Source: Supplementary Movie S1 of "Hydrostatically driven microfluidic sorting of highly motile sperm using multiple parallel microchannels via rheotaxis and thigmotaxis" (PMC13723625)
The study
The authors build a pump-free PDMS-on-glass device in which many parallel microchannels (each 5 mm long, 50 µm wide, 10 µm high) join semen reservoirs to a collection reservoir. They vary the number and spacing of channels and the reservoir shape, and combine experiments with simulations of swimming sperm. Thawed frozen semen from a Japanese Black bull is used, at 38.5 °C. A difference in liquid volume between reservoirs is set to drive flow from the collection reservoir towards the semen reservoirs.

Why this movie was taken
It is a representative microscope view of the cross-shaped device, with four semen reservoirs around one central collection reservoir and 240 channels in total. It is a single greyscale view; no fluorescent marker is described. Printed labels mark a microchannel (arrow) and the collection reservoir, along the bottom; the channels run vertically above it. Small bright objects in the channels are sperm. Frame interval, playback speed, scale and time after loading are not given.

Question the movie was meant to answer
How do sperm move in the channels and at the boundary between the channels and the collection reservoir?

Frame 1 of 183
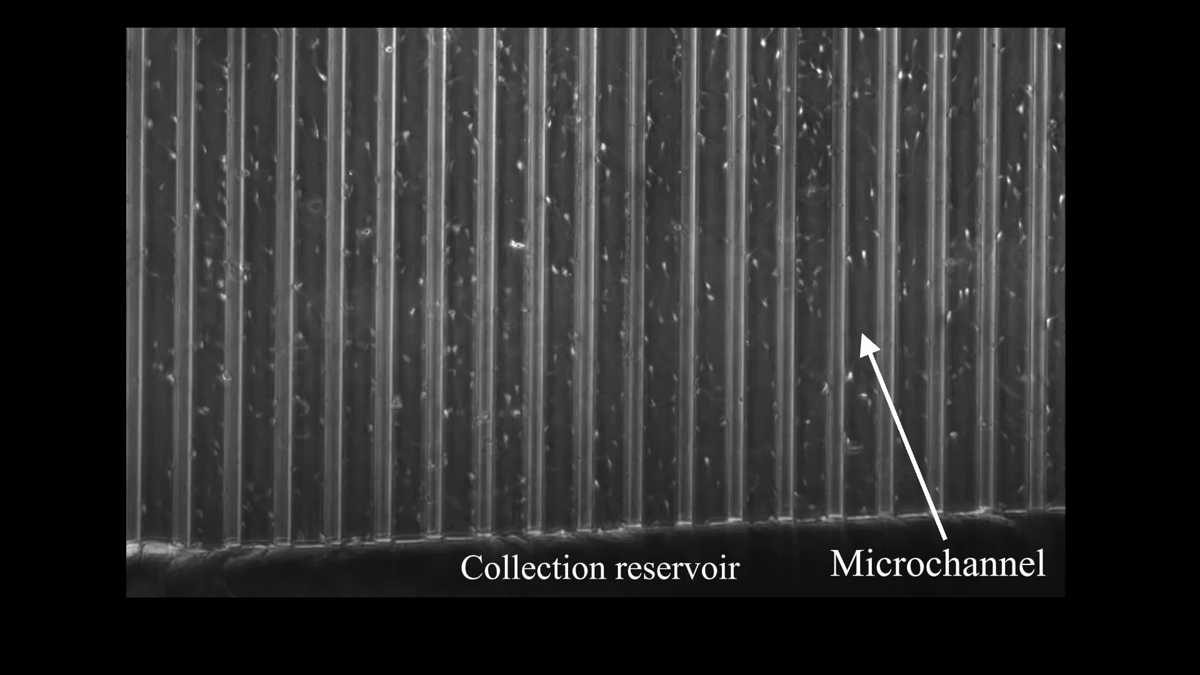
Bull sperm are being sorted here by their own swimming. Each cell is driven by a flagellum whose dynein motors, fuelled by ATP, bend the axoneme in travelling waves. Fluid should run from the collection reservoir back towards the semen reservoirs. In other mammalian sperm work, shear near a surface turns swimming cells to face upstream (rheotaxis), a passive effect of the flow acting on head and tail, while immotile cells are carried downstream. The device should therefore deliver motile sperm to the collection reservoir and hold back cells killed or weakened by freezing and thawing. The movie tests whether sperm advance against the flow and what they do at the channel exit.

Sperm already occupy all the channels in view, right down to the mouths, so the semen was loaded some time before. Many heads lie roughly along the channel axis and a good number sit beside the side walls, as expected of swimmers that follow surfaces, though flow alone could also align cells. The 10 µm ceiling keeps cells in a thin layer; flagella are mostly unresolved. A few larger bright bodies are probably clumps or debris. No sperm can be made out in the dark reservoir, perhaps because they leave the focal plane there. A single frame cannot separate swimming from drifting cells.

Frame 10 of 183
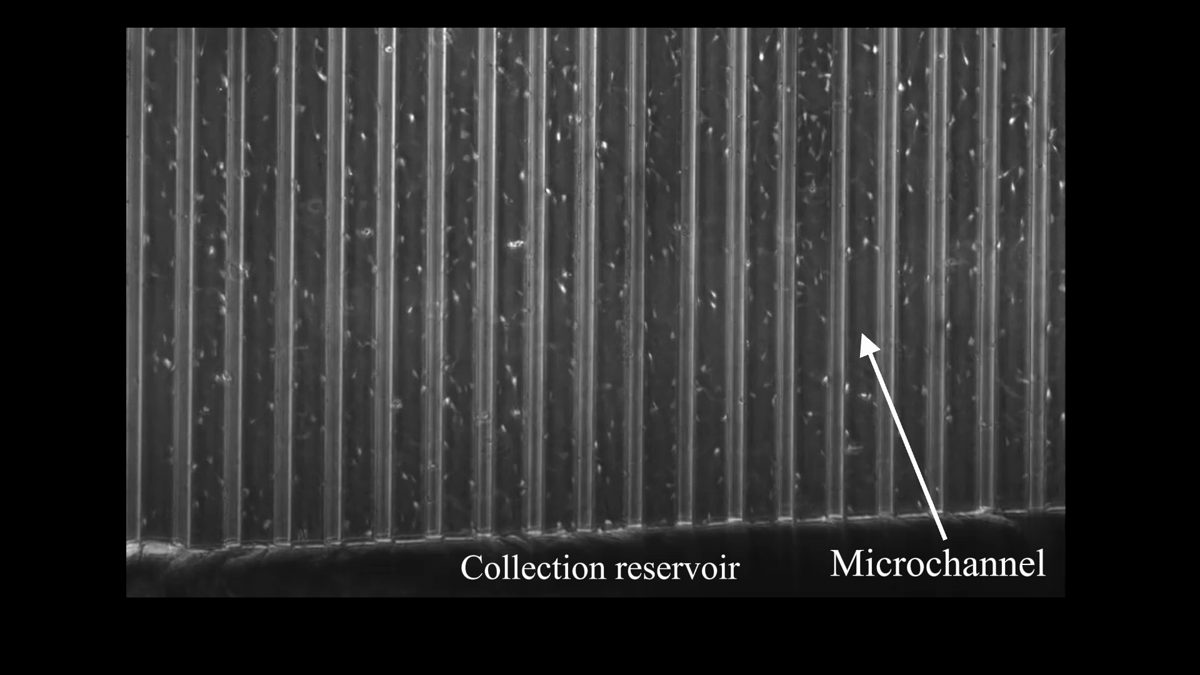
The sperm are swimming both ways along the channels at once, as two interpenetrating streams. Followed from frame to frame, about half of the roughly 320 cells I can track advance towards the collection reservoir, over a third retreat from it, and about one in seven barely moves. Movers in either direction typically cover one to one and a half head lengths over this interval. In the central channels two neighbouring sperm advance together by that amount, so theirs is an ordinary pace rather than a slow creep.

Cells pass one another within single channels. A pressure-driven flow in a straight channel should run one way, so drift alone cannot explain both streams and many cells on each side must be beating. The designed flow is not seen independently, but here it is evidently not strong enough to sweep the population one way.

A cell at one wall, a ring-shaped body and the bright clump stay put, so they are probably stuck to the glass or PDMS. No sperm visibly accumulate at the mouths.

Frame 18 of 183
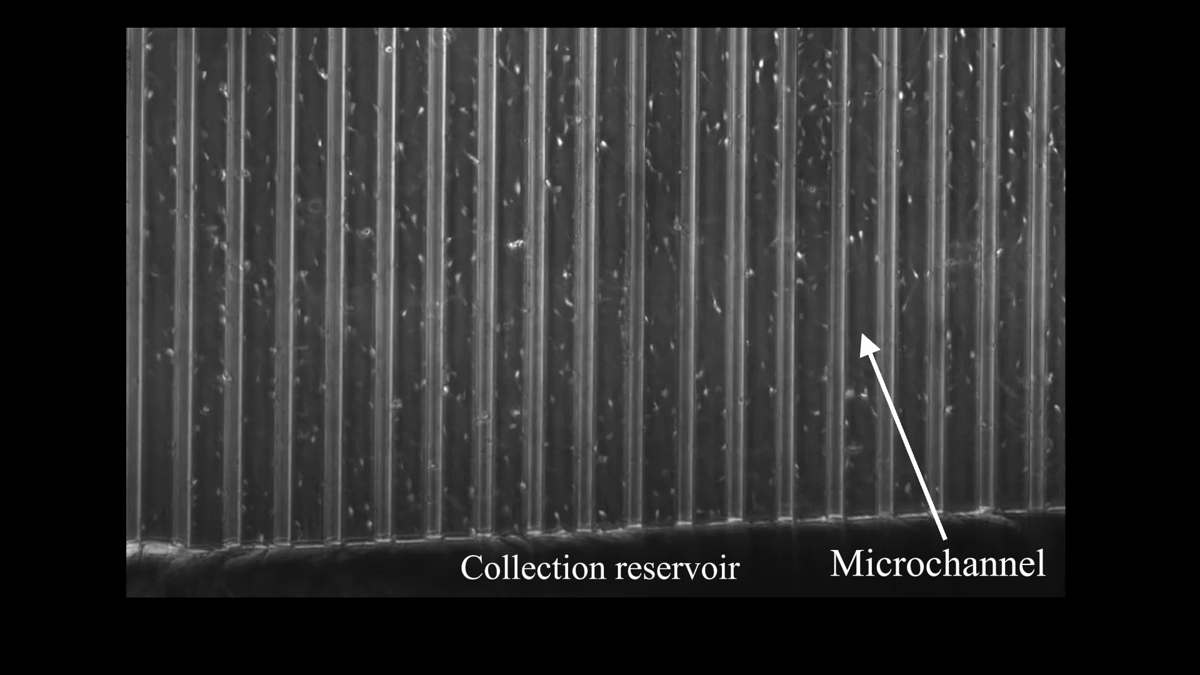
The two opposed streams of sperm persist, which is what steady self-propulsion should produce. In the channels around the arrowed one, several well-separated cells each advance towards the collection reservoir by a head length or two, with no clear reversal. In the arrowed channel itself, a pair above the arrow tip does the opposite: both members retreat from the reservoir by about one to one and a half head lengths while a wall-side cell advances past them. Shared drift cannot carry neighbours in one channel both ways.

The mid-channel member of the pair shows a faint tail trailing towards the reservoir, so it is swimming away head first rather than being washed back. In a central channel, another cell shows what looks like a tail trailing away from the reservoir, the posture expected of an advancing swimmer. The heads also shift slightly from side to side, as a beating flagellum would make them do.

The ring-shaped body and the clump remain in place.

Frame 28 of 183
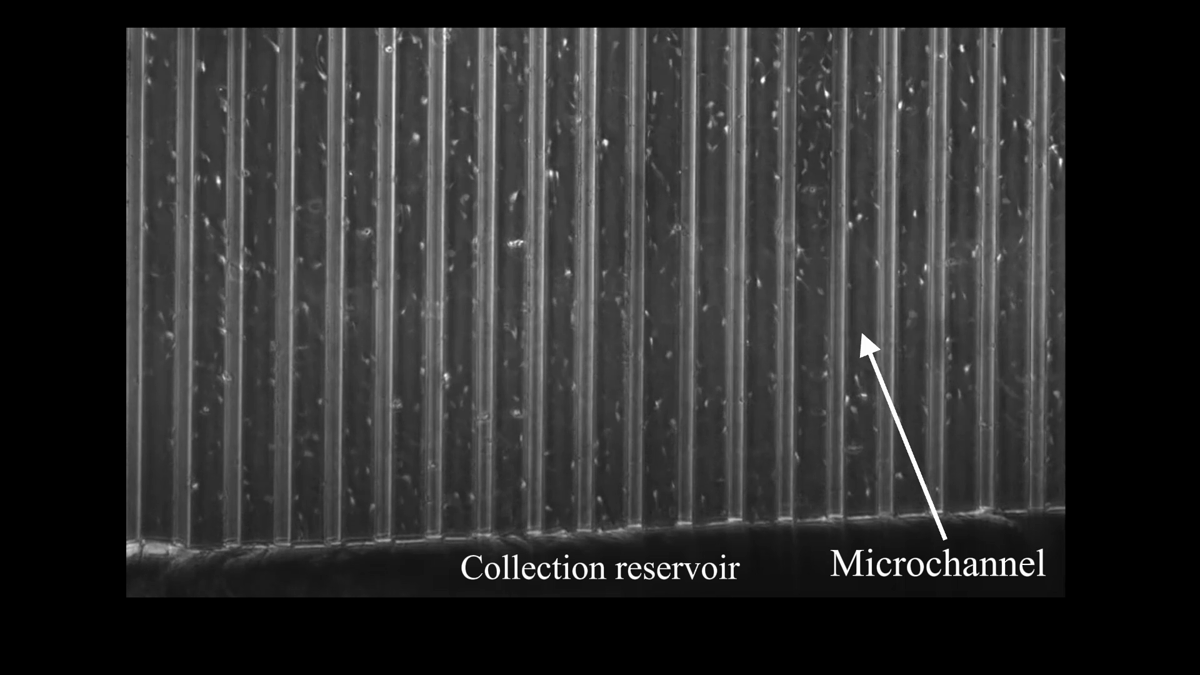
Sperm keep to their opposite headings both within and between channels. In the arrowed channel, the pair above the arrow tip continues away from the collection reservoir by one to two head lengths, while in the next channel a single sperm advances by about the same distance. Neighbouring channels fed from the same reservoirs should carry similar flow, so these are probably swimmers facing opposite ways. The two paces are also alike, as expected if swimming speed outweighs the flow.

With flow as designed, the advancing cell is an upstream swimmer and the pair swims downstream. Weak cells being washed back are a poorer fit, because a tail was seen trailing behind one member of the pair and a washed-back cell has no reason to travel head first. This means that heading, as well as motility, decides which cells the device collects.

In channels on the side away from the arrow, a few sperm reach the mouth and vanish at its edge, while others appear there and head inward. The clump, the ring-shaped body and several wall cells remain in place.

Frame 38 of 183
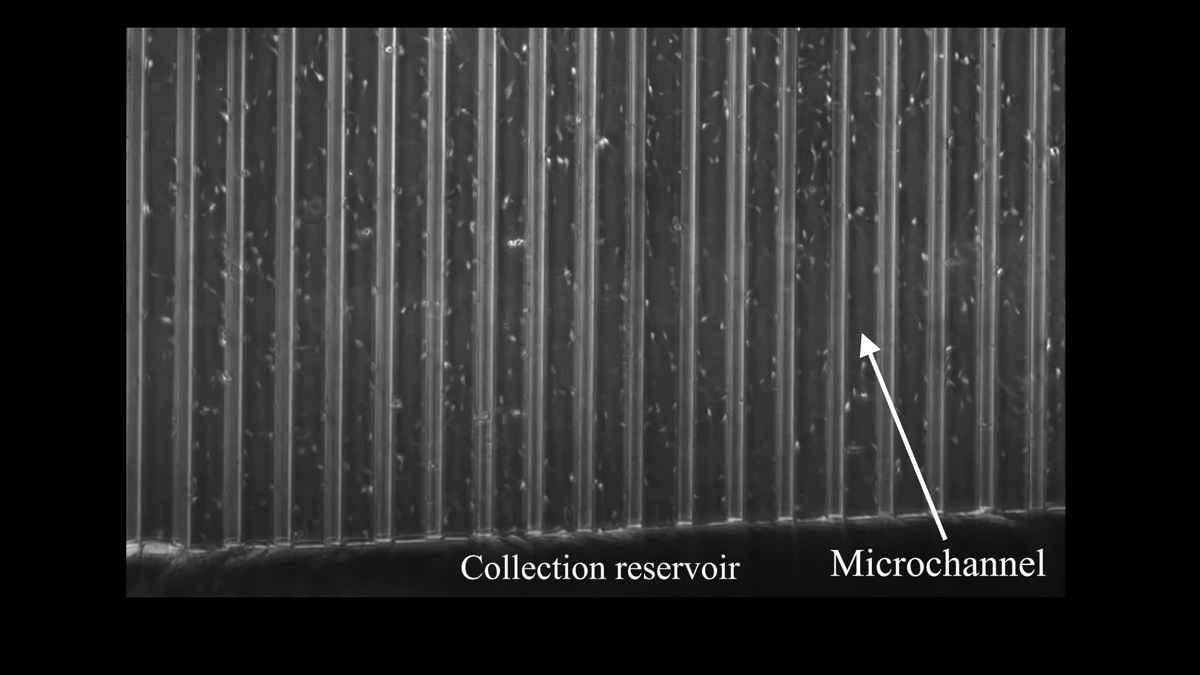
At the channel mouths, sperm are both reaching the collection reservoir and coming in from its edge. In the outermost channel farthest from the arrow, a wall-side sperm arrives at the corner of the mouth and disappears against the bright edge. A few frames later a different-looking cell appears nearer the middle of the same mouth and starts inward. The first has probably left the channel. The second may be returning from the reservoir, or could be the first cell turned round at the edge, because the dark reservoir hides what happens between.

The opposed movement inside the channels continues. The arrowed pair retreats by about a head length or less, its two heads changing angle, while the single sperm in the next channel advances by a similar amount. Both are somewhat below the typical pace here, perhaps from brief surface contact.

Some immobilised sperm may still be alive. A bright cell near a wall keeps its place but changes angle and outline repeatedly, probably pivoted by its own beat, though flow jostling is possible. The clump and ring-shaped body have not moved.

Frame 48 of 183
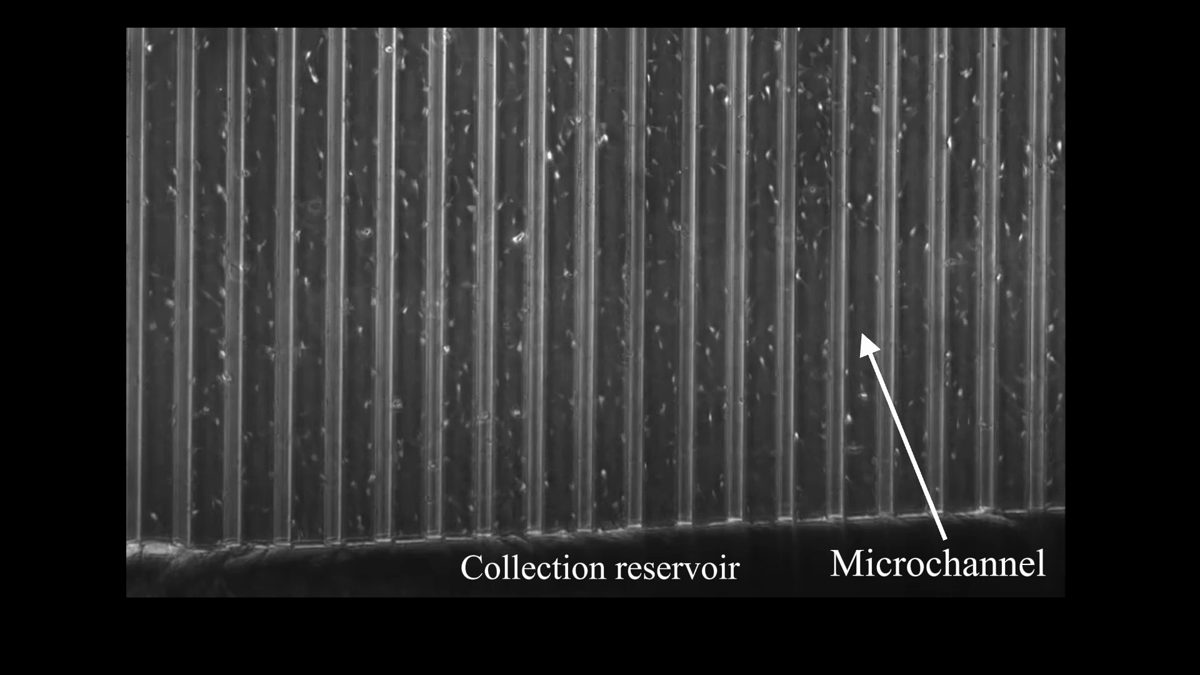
The cell clump in the central channels is turning and starting to slip: its long axis swings from across the channel to oblique, and its centre shifts a little over half a head length away from the collection reservoir. It held its place until now, so its hold on the wall is loosening. Live sperm caught in it, with flagella still beating, could supply the torque. Flow pushing on an unevenly held aggregate could do the same, as no tails are resolved.

The opposite movements near the arrow continue. The single sperm in the next channel advances towards the reservoir by more than a head length without a visible reversal. In the arrowed channel both members of the pair retreat by about one and a half head lengths, one along the wall and its partner changing angle as it goes, which again points to active beating.

The wider population shows the same mixture, with the two streams moving at similar speeds. Several bright cells at the walls stay put.

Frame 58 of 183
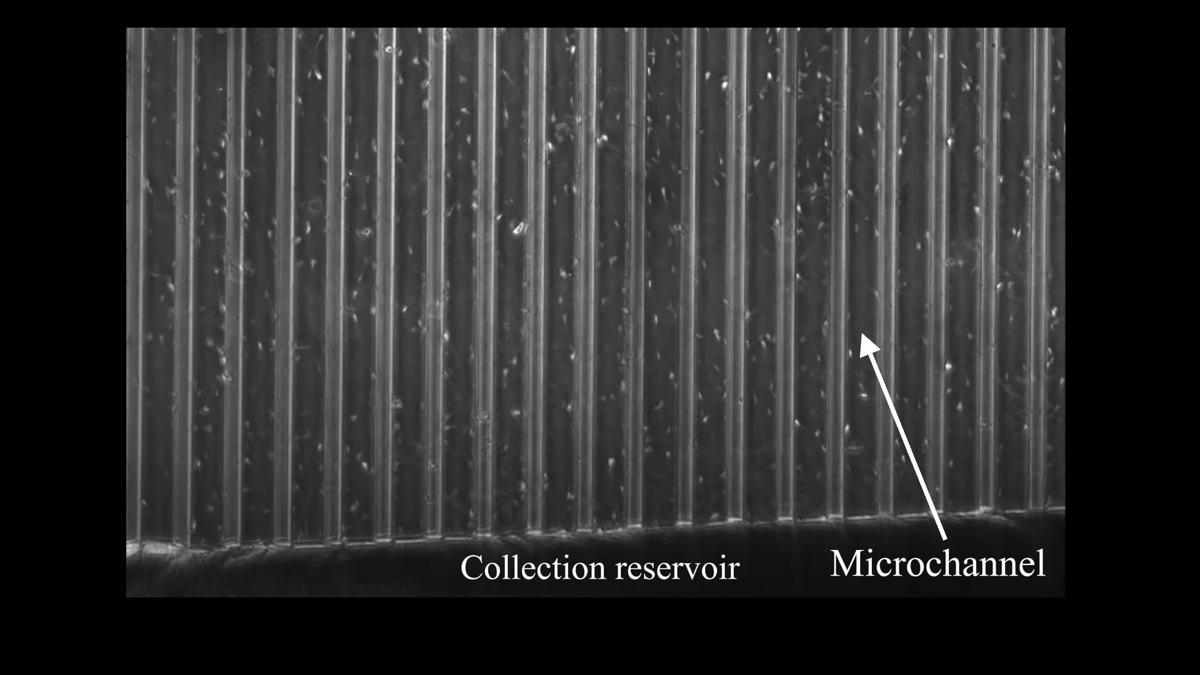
The cell clump is now creeping away from the collection reservoir, against fixed bodies that hold their place. It travels a little over a head length in small steps without a clear reversal, and keeps turning. My earlier "loosely anchored" reading therefore needs correcting: the clump is at least intermittently free to slide along the wall.

Sperm joined at different angles would push against one another, so such an aggregate probably swims poorly. Its creep is in the direction of the designed flow towards the semen reservoirs, but drag against the wall or an uneven pull from live cells could also set its path, so it is a weak flow marker.

The free sperm around it swim both ways at similar speeds and pass one another, so any flow is slow compared with swimming. A bright sperm beside a nearby wall keeps its place but changes outline and brightness, consistent with a tethered cell rocking or rolling.

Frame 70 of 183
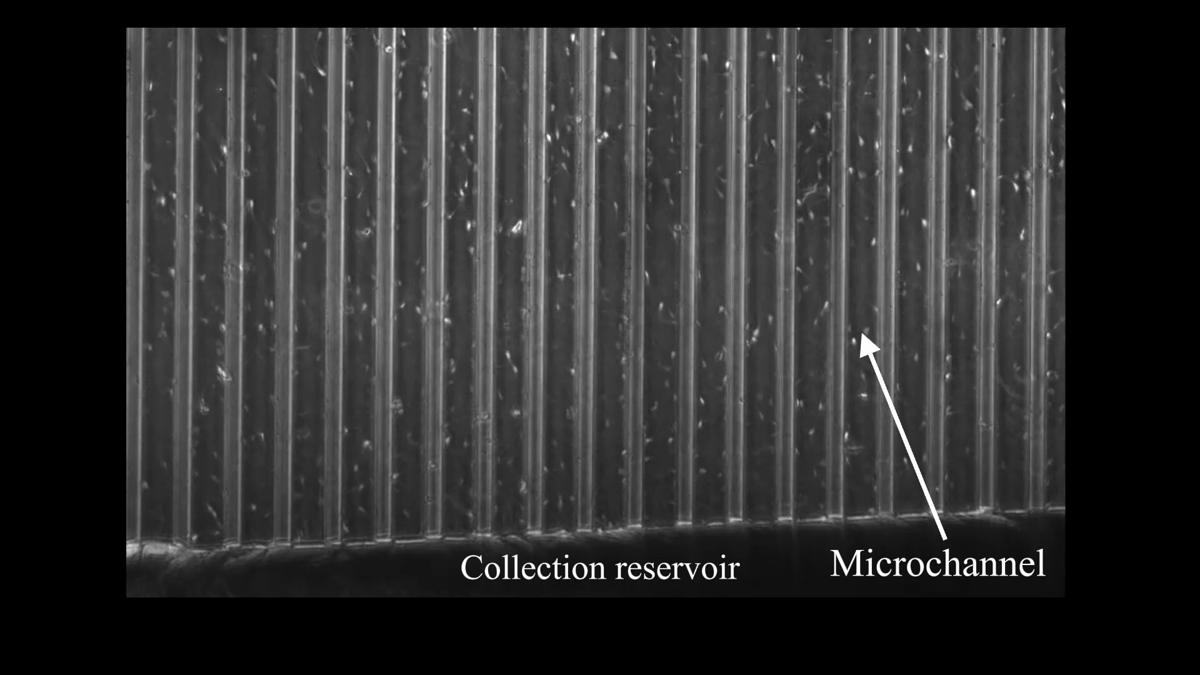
Opposed streams of sperm are crossing in the channel on the near side of the arrowed one. At its wall, about four sperm-sized bodies first overlap as a faint loop, which late in the interval opens into a longer, branched shape. A bright wall-side cell in it has been retreating from the collection reservoir, while others come from the far side, so the shape is most simply swimmers meeting and passing. Brief tangling of tails is possible but not resolved.

On the far side of the arrowed channel the same mixture holds. In the next two channels, one bright cell each retreats by about two head lengths, while in the channel beyond, a wall-side sperm advances by a similar amount. These distances are typical for the movers here, so the retreating cells need not be weak: many are probably swimmers facing downstream.

The bright central clump turns slightly but barely travels, so its creep was intermittent. A bright cell at a wall remains stuck.

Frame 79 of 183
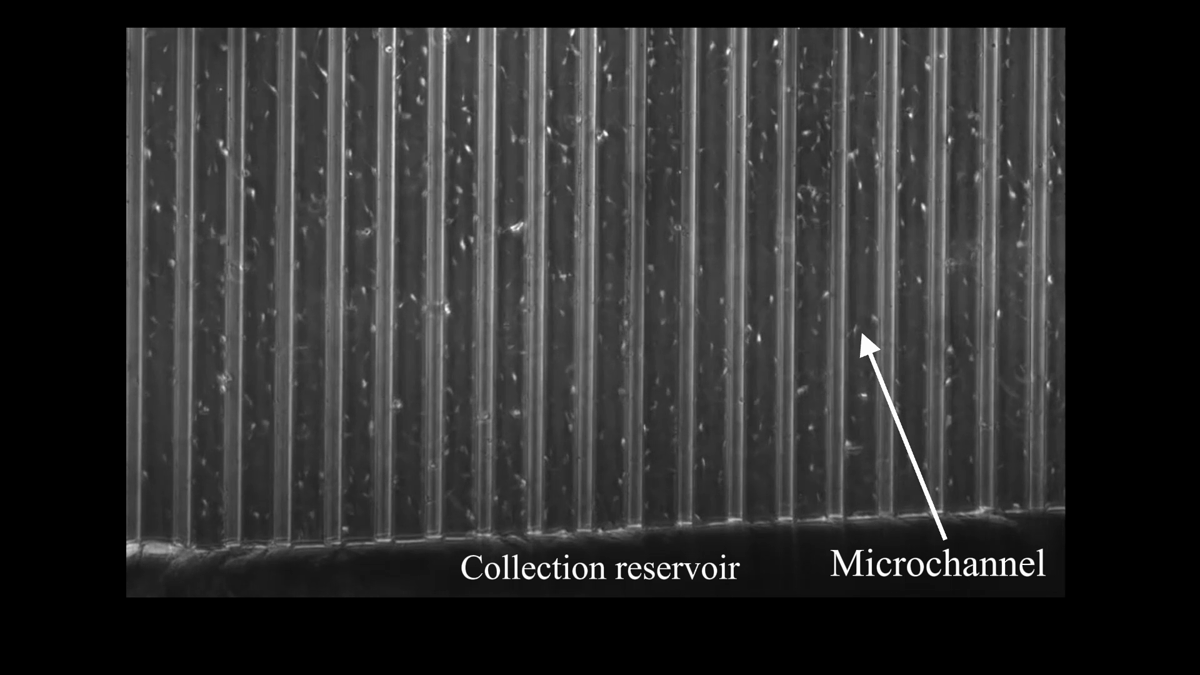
The looped group in the channel beside the arrowed one has resolved into separate sperm leaving in opposite directions. The bright wall-side cell moves further from the collection reservoir while two others advance towards it, and by the end of the interval the outermost are about five head lengths apart. Cells that part so cleanly were probably swimmers passing, at most briefly in contact, rather than a tangle being pulled apart.

The central clump holds its place along the channel but swings crosswise and shows a thin extension. It seems held at the wall for now, with either live cells or flow turning the free end.

At the end of the array farthest from the arrow, one sperm retreats from the reservoir by more than a head length while another in its channel advances by somewhat less. Both paces are ordinary for these cells, so opposite headings explain them better than one weak and one strong swimmer. The ring-shaped body has not moved.

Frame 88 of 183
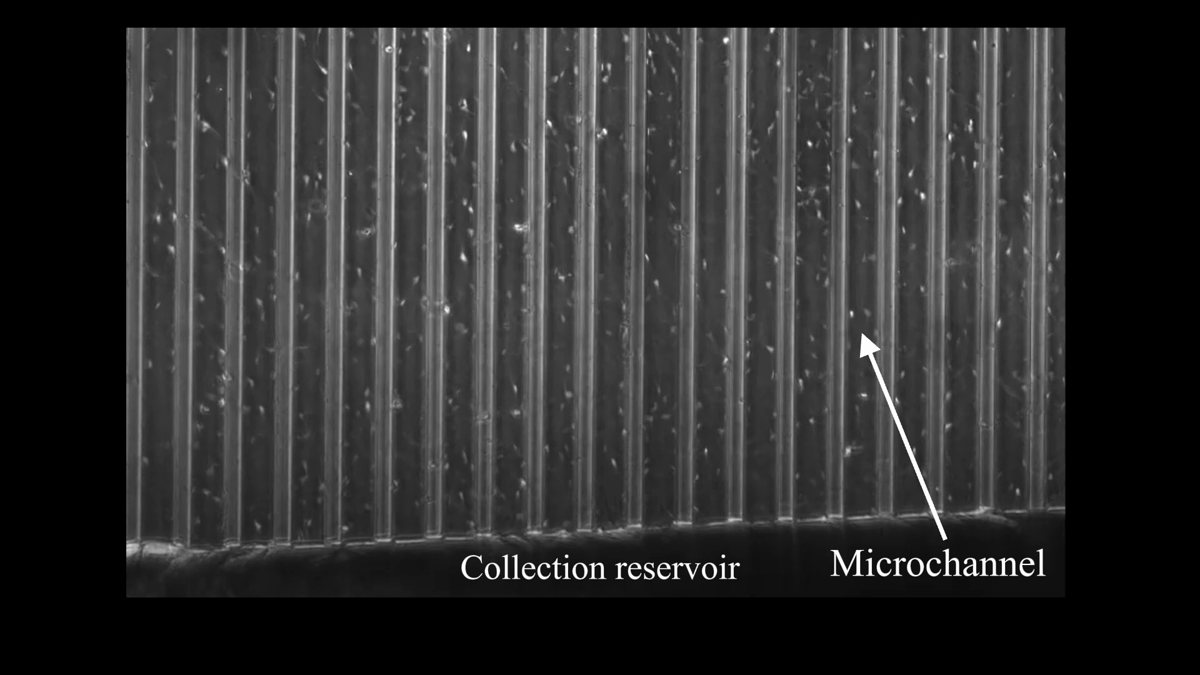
A sperm can stop at a wall after a long run. In the channel beside the central clump, on the side away from the arrow, a bright wall-side cell that had been retreating steadily from the collection reservoir is now parked at one spot. It lies close to a fixed mark on the wall, so brief adhesion or snagging there is likely, though its tail is not resolved.

At the end of the array farthest from the arrow, the two streams share a single channel: one cell advances towards the reservoir by more than a head length while another, wall-side, retreats by nearly two. That cannot be one flow carrying both. With flow as designed, the advancing cell swims upstream and the other is probably a swimmer facing downstream.

The central clump keeps its place, but its thin extension folds back and it ends more compact. That suggests a flexible aggregate held at the wall, flexed by live cells or by flow. The ring-shaped body stays put.

